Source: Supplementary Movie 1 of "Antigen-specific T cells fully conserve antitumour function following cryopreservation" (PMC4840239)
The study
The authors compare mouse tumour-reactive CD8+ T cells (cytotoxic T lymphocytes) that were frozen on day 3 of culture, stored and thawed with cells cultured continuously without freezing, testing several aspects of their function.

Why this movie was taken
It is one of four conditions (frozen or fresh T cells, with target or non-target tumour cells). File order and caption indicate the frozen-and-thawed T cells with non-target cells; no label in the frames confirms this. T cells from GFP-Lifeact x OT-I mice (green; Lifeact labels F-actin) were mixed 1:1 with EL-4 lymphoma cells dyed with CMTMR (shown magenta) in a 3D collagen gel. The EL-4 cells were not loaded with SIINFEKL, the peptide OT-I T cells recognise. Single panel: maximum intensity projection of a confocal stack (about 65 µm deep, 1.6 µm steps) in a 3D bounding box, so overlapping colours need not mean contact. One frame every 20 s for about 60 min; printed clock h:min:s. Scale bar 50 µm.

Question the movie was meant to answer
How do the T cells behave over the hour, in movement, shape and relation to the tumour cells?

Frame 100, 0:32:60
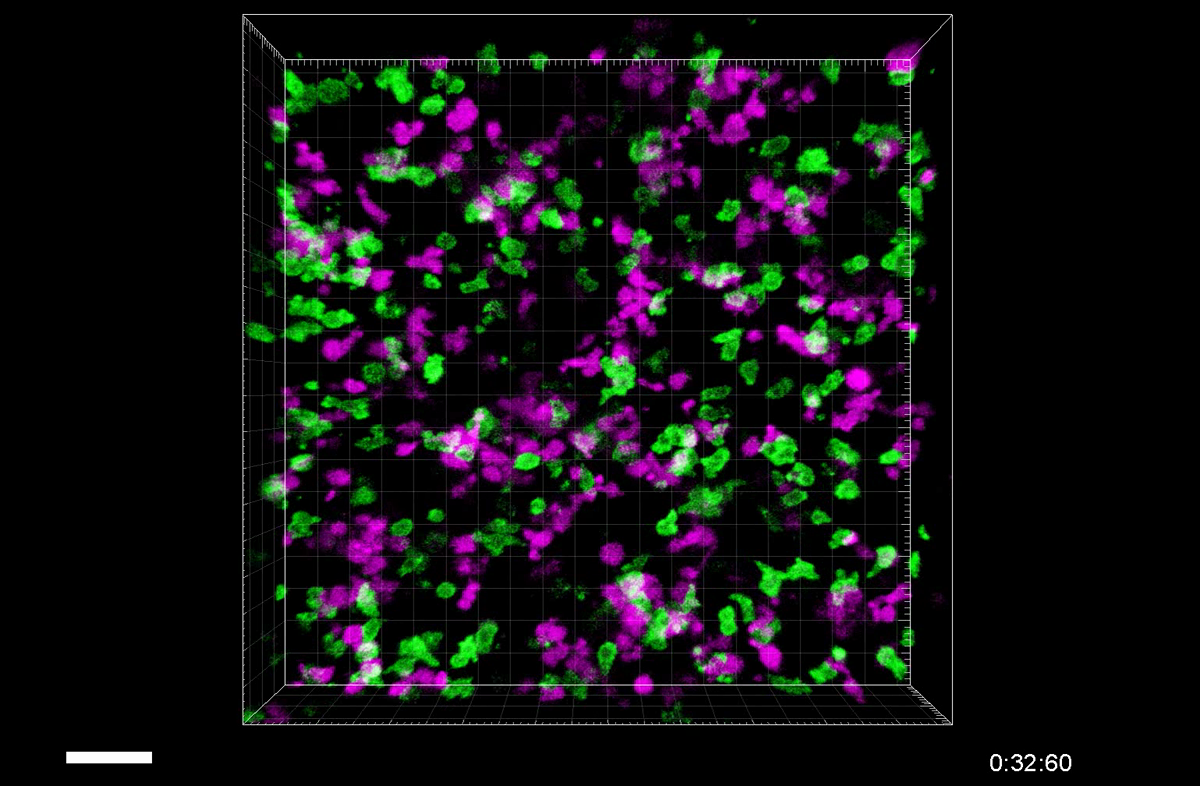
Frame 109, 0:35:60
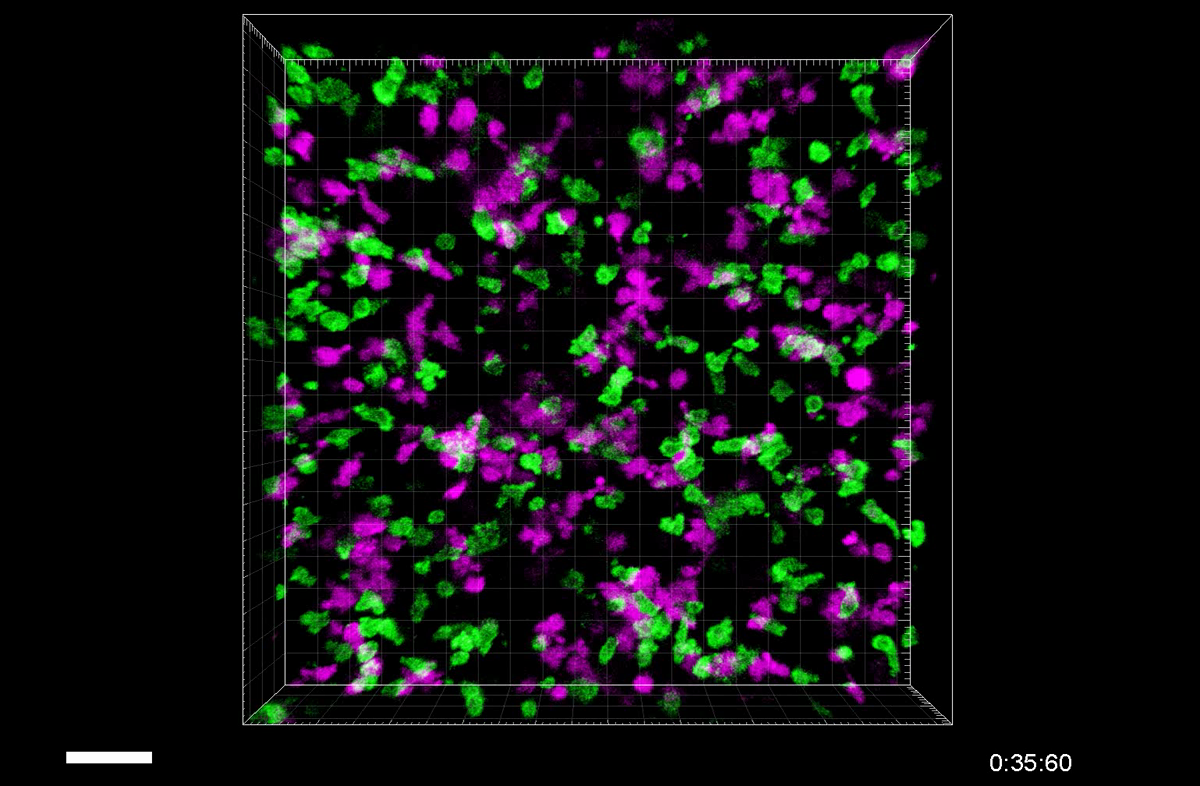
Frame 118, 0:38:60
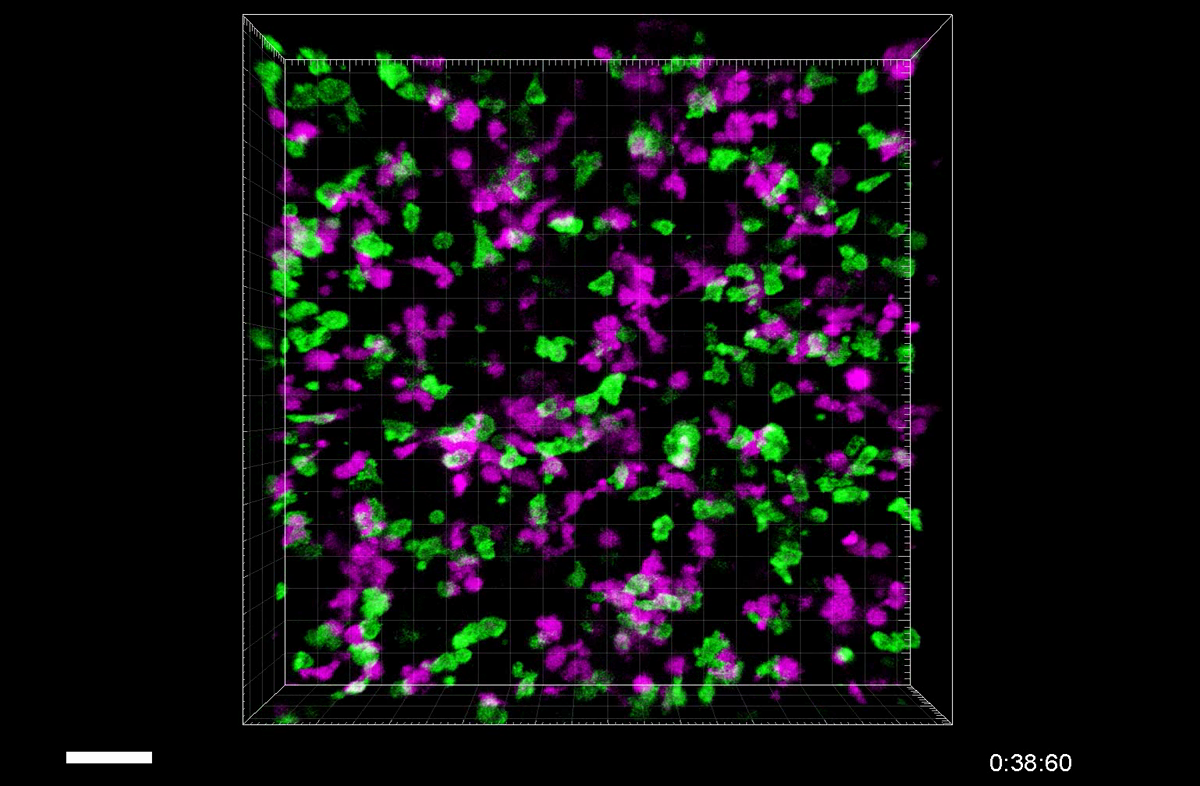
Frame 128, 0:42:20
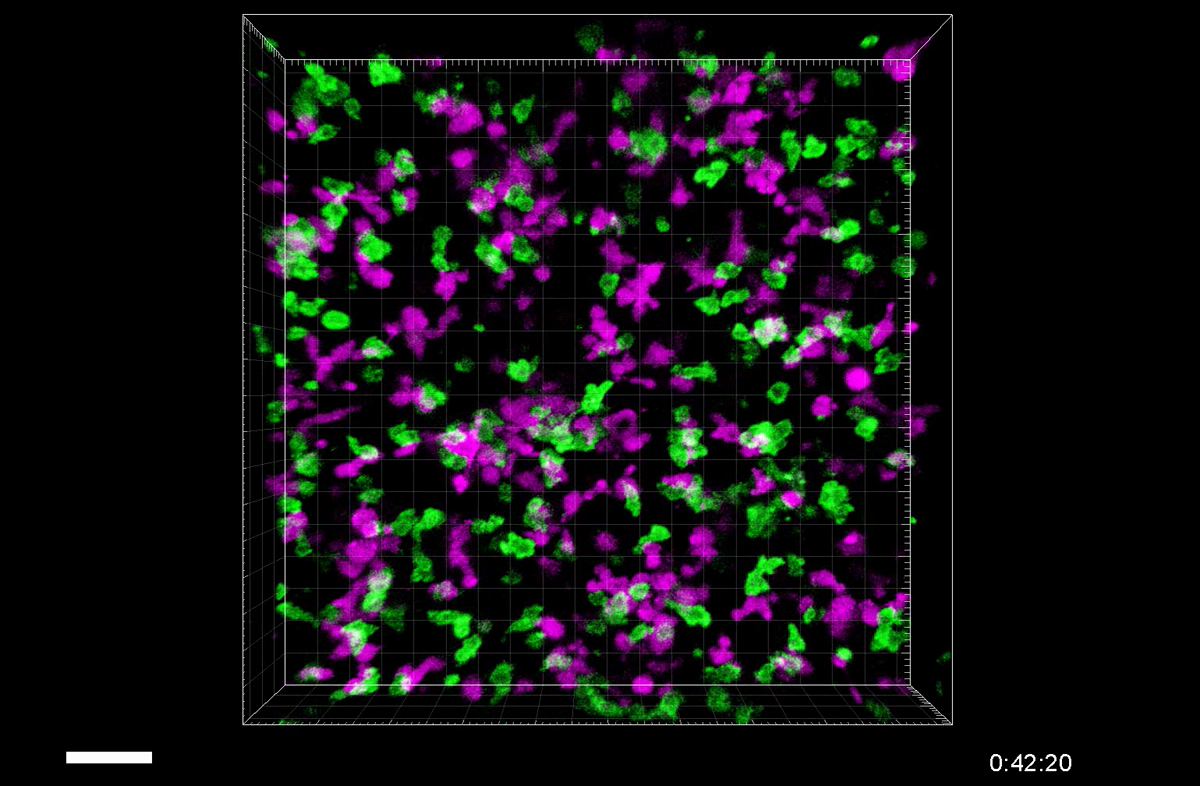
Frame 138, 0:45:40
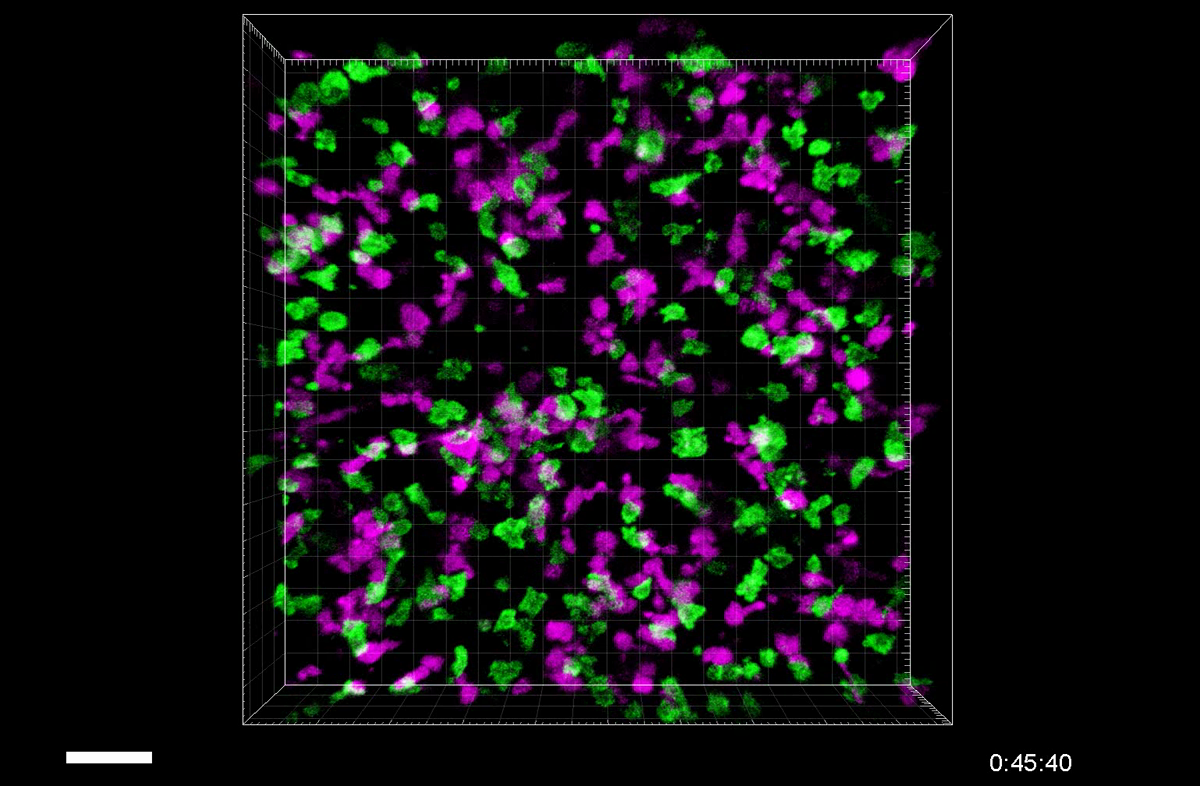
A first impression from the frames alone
T cells form a rosette on one non-target EL-4 site, with a small Lifeact ring inside the tumour-cell outline. Seen: from about 0:32 this EL-4 site carries T-cell signal in nearly every sampled frame. A Lifeact rim appears around 0:43-0:47. By about 0:50-0:55 several T cells sit like petals around the dyed body, and a small ring or bright spot lies within its outline. The site starts as a spread, branched EL-4 form and looks rounder later. Known: cytotoxic synapses can show an actin ring face-on, but a T-cell cortex seen in projection looks the same, and lymphoid cells can enter other cells (emperipolesis). Inference: one site may be attracting and holding T cells without added peptide, through adhesion, a chemokine, cross-reactive recognition or stress, or a T cell may be partly inside the tumour cell. The earlier rim broke into patches around 0:47-0:48, so the later ring may be a different cell.

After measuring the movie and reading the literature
T cells crowd one unpulsed tumour-cell clump
In one of 78 tumour-cell sites, T cells crowd around a clump carrying no added peptide and an actin ring crosses its outline, but the crowding is only borderline above chance, the T cells are not held there when the rosette is present, and a flat projection cannot show whether the ring is inside.

What cannot be tested comes first. The movie is a flat projection, so inside, above and beside cannot be told apart, and no test of cause is possible.

The observation stands, at 1 of 78 EL-4 sites in one movie. A bright branched dyed body near the left of the central cluster is overlapped by T cells, with several around it like petals near 0:50-0:53. In frames 98-169 it has the highest T-cell cover of the 78 sites, 0.55 against a mean of 0.19. It starts earlier than reported: some T-cell signal surrounds it in every frame.

Is this more than crowding? My first shift test said no (P=0.27), but it counted this crowd in its own null. With the crowd left out, P is about 0.008 for the reader's window, and the excess survives correction for local EL-4 area (2.73 SD, rank 2). That goes against a pure chance reading. Yet the window was chosen after looking: P is 0.055 and 0.43 for its two halves, and 0.30 for the whole movie. No site in the fresh non-target movie stands out (P=0.16). Across sites, unpulsed EL-4 cells do not gather T cells in either non-target movie, whereas pulsed ones do in both (P about 0.001). So accumulation here is borderline.

Holding can be tested in part. Persistence was above the median early in the movie (rank 5 of 28 in frames 1-97, rank 4 of 37 in 98-133), but low when the rosette is seen (rank 38 of 42 in frames 134-169). T-cell cover turns over there faster than at most sites.

The Lifeact ring is real. It crosses the body from about frame 125, turns patchy at 148-150, and is seen again until about 171. One cell or two is not settled. Strict enclosure is met in 3 frames. The dye dims under the ring and the dim spot follows it, which hints at a dent or gap. But T cells dim other bright EL-4 bodies as much (-23.6 here, -24.5 overall in frames 141-180; similar in all movies), and the sign reverses in frames 167-175. The dip is not diagnostic.

The paper plots population motility, including a minority of arrested cells without peptide, and near-zero non-target killing, but no such site. The nearest later work saw no significant accumulation at non-cognate EL4. I judge ordinary T-cell traffic seen in projection as likeliest, about 70%, with a local accumulation at 15%.

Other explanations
1) Local accumulation at this clump (adhesion, chemokine, T-T contact, geometry), about 15%. For: P=0.008 in the chosen window, above-median persistence in frames 1-133, cover rising over the hour. Against: window chosen after looking, 1 site of 78, P=0.30 over the whole movie, fast turnover in 134-169, not seen in fresh non-target. Mechanism untested.
2) T cell indenting the clump or lying in a gap in it, about 12%. For: the dip tracks the ring, and colour-blur simulation does not reproduce it. Against: equal dips elsewhere, and the reversed sign in 167-175.
3) Cell-in-cell (emperipolesis), about 2%. For: enclosure in 3 frames. Against: only 3 frames; ring object joins outside T-cell signal before and after; no z data.
4) Face-on cytotoxic synapse ring, about 1%. Against: no peptide; ring wanders and changes size; near-zero non-target killing in the paper.
5) EL-4 nuclear shadow: possible part-cause of the dip after frame 142, when it stays near one place; earlier it moved with the ring.
6) Codec colour bleed: as sole cause rejected.

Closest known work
PMC7669268 (passages opened), nearest: OT-I Lifeact-GFP CTLs with EL4 in collagen accumulate at cognate masses through CCL3/CCL4, with no significant accumulation at a non-cognate one. Same cells and gel type. Left as new: only that 1 of 78 unpulsed dispersed sites was crowded in one window, borderline.
PMC4840239 (source, opened): a minority of arrested T cells without peptide (Figure 2); no site or ring.
PMC3824662 (not opened, search abstract): killer cells internalised in tumour cells; differs because internalisation is not shown here.
PMC6490704, PMC8534218 (not opened, search abstracts): cell-in-cell reviews.
PMC4448150 (not opened, search abstract): CTL synapse actin with targets; ours is a projection without peptide.

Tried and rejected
First null (wrapped shifts, P=0.27) was too lenient because it included the crowd itself; replaced by interior nulls, which changed my conclusion from 'chance' to 'borderline'. Red-matched controls were too few (4-7 sites), so cover was regressed on local EL-4 area. Fixed-window dip test: strongest focus window ranks 16 of 77. The main block test of the dip stopped at frame 160, so frames 141-180 were added; one focus block of -133 at y=460 lies at the lower body edge, where the EL-4 outline itself changes. Luma alone cannot decide dye loss. Hole finder caught body edges in some frames. An enclosed green speck at frames 69-84 existed before EL-4 cells closed round it, showing enclosure can arise by EL-4 movement. A script failure on movie 2 was corrected.

